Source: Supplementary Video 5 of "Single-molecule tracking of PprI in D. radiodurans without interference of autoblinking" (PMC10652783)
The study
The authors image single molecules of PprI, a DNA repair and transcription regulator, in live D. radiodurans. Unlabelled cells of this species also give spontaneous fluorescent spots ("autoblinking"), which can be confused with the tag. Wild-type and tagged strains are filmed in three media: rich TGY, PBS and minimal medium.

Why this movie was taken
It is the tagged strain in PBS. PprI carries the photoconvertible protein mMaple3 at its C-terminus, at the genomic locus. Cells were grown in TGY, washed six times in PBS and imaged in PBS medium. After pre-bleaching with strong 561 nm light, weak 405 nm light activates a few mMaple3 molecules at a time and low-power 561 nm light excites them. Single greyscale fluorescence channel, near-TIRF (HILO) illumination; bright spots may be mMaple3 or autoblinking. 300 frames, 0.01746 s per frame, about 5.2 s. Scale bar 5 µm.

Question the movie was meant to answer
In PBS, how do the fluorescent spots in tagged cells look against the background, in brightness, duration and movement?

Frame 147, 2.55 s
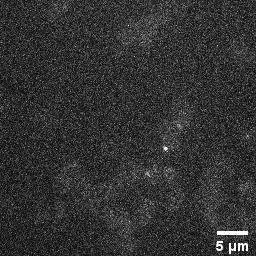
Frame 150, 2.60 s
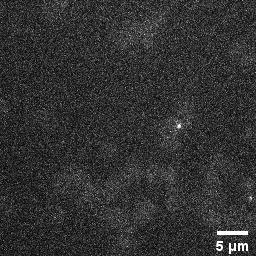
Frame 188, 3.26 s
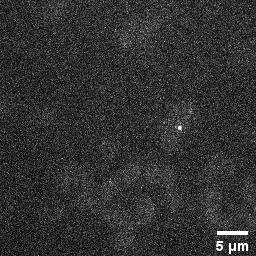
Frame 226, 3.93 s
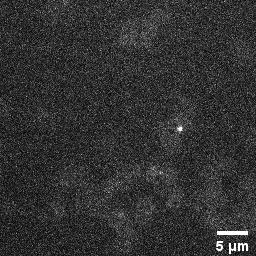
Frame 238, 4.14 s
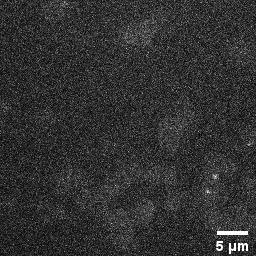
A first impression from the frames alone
One emitter changes light-output state at its site, then outshines the others for about 0.9 s. Seen: a site lit at 2.53 s flickers and fades to about half output. It is dark for one exposure at 3.16 s, then returns in place brighter and much steadier until 4.10 s, near the display limit in many exposures, and is lost in one step. Most other emitters here last one to four exposures. Established: a typical single mMaple3 bleaches after a limited photon number, with interruptions by dark states. Inference: such a large, steady total output makes this a photon-budget outlier. It could be a second fluorophore taking over, several tags on one complex, an unusual mMaple3 state, or a bright long-lived autoblinker. If autoblinking, the most striking spot in the tagged strain would not be PprI.

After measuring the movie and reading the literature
One spot fades, blinks off, returns twice as bright
In one of six movies of these bacteria, one glowing spot fades, goes dark for about one sixtieth of a second and returns roughly two to three times brighter for almost a second while creeping half a micrometre; this is probably blinking of the fluorescent tag, but the movies cannot prove whether one tag, two tags or a natural blinker is responsible.

What cannot be tested comes first. These clipped, compressed movies hold no raw photon counts, spectrum or fixed mMaple3 control, so the identity and number of fluorophores stay unproven. The matched untagged PBS movie is also too small to settle it: 0 of 130 tracks last 20 frames, against 6 of 419 here (p 0.20 per track, 0.07 per cell area).

What is seen is one event, 1 of 54 long tracks in six movies. A spot lights at frame 146, fades to about half, is dark or nearly dark in frame 182, returns in 183, holds for 54 frames (0.94 s) and is gone by 237. The flanks of the spot, which are not clipped, are 1.6-1.9 times the early bright phase and about three times the dim phase, so the rise is real. It is not much steadier than before, and it does not stay put: it creeps about 0.6 um while cells shift at most 0.15 px.

Is it tag or autoblinking? Pooled over three pairs of movies, 30 of 2078 tagged tracks last at least 20 frames against 0 of 413 untagged (p 0.004). At 10 frames the pooled rates do not differ (67 against 9, p 0.17), so duration alone is weaker evidence than I first wrote. Brightness helps: 113 noise units here, at most 75 in the 9 long untagged tracks. Published autoblinkers leave at about 18 per second at any laser power. I put the tag at 80-85%.

What changes the output? Position and mobility continue across the gap, so one carrier is the simplest inference. One mMaple3 returning from a dark state with higher output is my first choice (40%), a second tag next (27%). Against one molecule: no other long track in this movie steps up so sharply, and the later spot is wider, which simulated clipping does not produce. Against two: no half-height step, and the widening is nearly equal in all directions. Depth change remains possible.

The source paper plots long tagged durations up to 54 frames and allows one-frame blinks; all seven main figures were viewed and none shows this step. The nearest opened paper reports repeated blinking of single mEos3.2 and PS-CFP2 over seconds. What remains is a single example of a return at a higher level. It is a caution for counting molecules from brightness or duration, not a finding about PprI.

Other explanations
1. Second tag, same or adjacent carrier, 27%. For: brightness ratio, wider wings, a related PprI has a monomer-dimer equilibrium. Against: levels wander (3264, 4618, 4039, 3462), no half-height step at the end; widening is nearly equal in both axes (1.65 and 1.56), whereas two simulated fixed spots 2 px apart give 1.69 and 1.29 (1 px apart: 1.47 and 1.41).
2. Long-lived autoblinker, 15%. For: near the cell edge; untagged tracks of 10-19 frames exist (9 of 413) and the PBS control alone cannot exclude longer ones; the paper admits a remainder of bright long autoblinkers. Against: 0 of 413 untagged tracks reach 20 frames; brighter than all 9 long untagged tracks; published loss rate about 18 per s at any laser power, so 0.94 s is about exp(-17) if one exponential holds (my arithmetic).
3. Depth or illumination change, 10%. For: near-TIRF light, creeping spot, nearly isotropic widening. Against: the rise takes one or two exposures; the dim phase is not blurred (sigma 1.23).
4. Chance overlap, 5%: about 1% by uniform rates, raised for possible hot spots.
5. Display or compression artefact, 3%: the step is present in the unclipped wings.

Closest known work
Nearest opened: PMC7536177 (passages). Single PS-CFP2 and mEos3.2 blink repeatedly with cycles of seconds, and traces vary greatly between molecules. Same: bursts with gaps at one site. Differs: other fluorophores, on a glass-supported bilayer, and the passages describe on/off gaps, not a lasting rise in level. What is left as new: one in-cell example, in mMaple3-tagged cells, of a return at 2-3 times the level after a one-frame gap.
PMC10652783 (source, opened): long tagged durations and one-frame blinks allowed for; no level change described.
PMC6145920 (opened at passages): autoblinking in unlabelled D. radiodurans, loss about 18 per s, total photons about half of PAmCherry.
PMC3519878 (opened at passages): mMaple, possible reversible photoswitching at one site; not mMaple3.
PMC10904395 (opened at passages): D. geothermalis PprI monomer-dimer equilibrium; no imaging of this kind.
PMC6372142 (opened at passages): PAmCherry and Halo tracking; no mMaple3.
PMC10933604 (abstract; search inside gave no match): mEos4b green-state conformations.

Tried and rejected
- Peak height as brightness: clipped, replaced by wings and a censored fit.
- Fixed aperture at the end: false two-frame decline because the spot moved out.
- Drift, repeated frames: excluded.
- 'Unique photon outlier': Video 6 has an equal total.
- Track duration as proof of the tag: weakened; matched PBS control not significant, and no excess at 10 frames pooled.
- 'Clipping explains the wider spot': not supported by simulation.
- Two-unit staircase: not seen.
- Relighting within 20 frames and 2 px: 0 of 11 here, 2 of 38 in Video 6, so quick relighting in place is uncommon by this measure, which speaks mildly against 'ordinary'; it cannot count gaps inside a track.
- Searches for brightness jumps in single fluorescent proteins: no close hit.

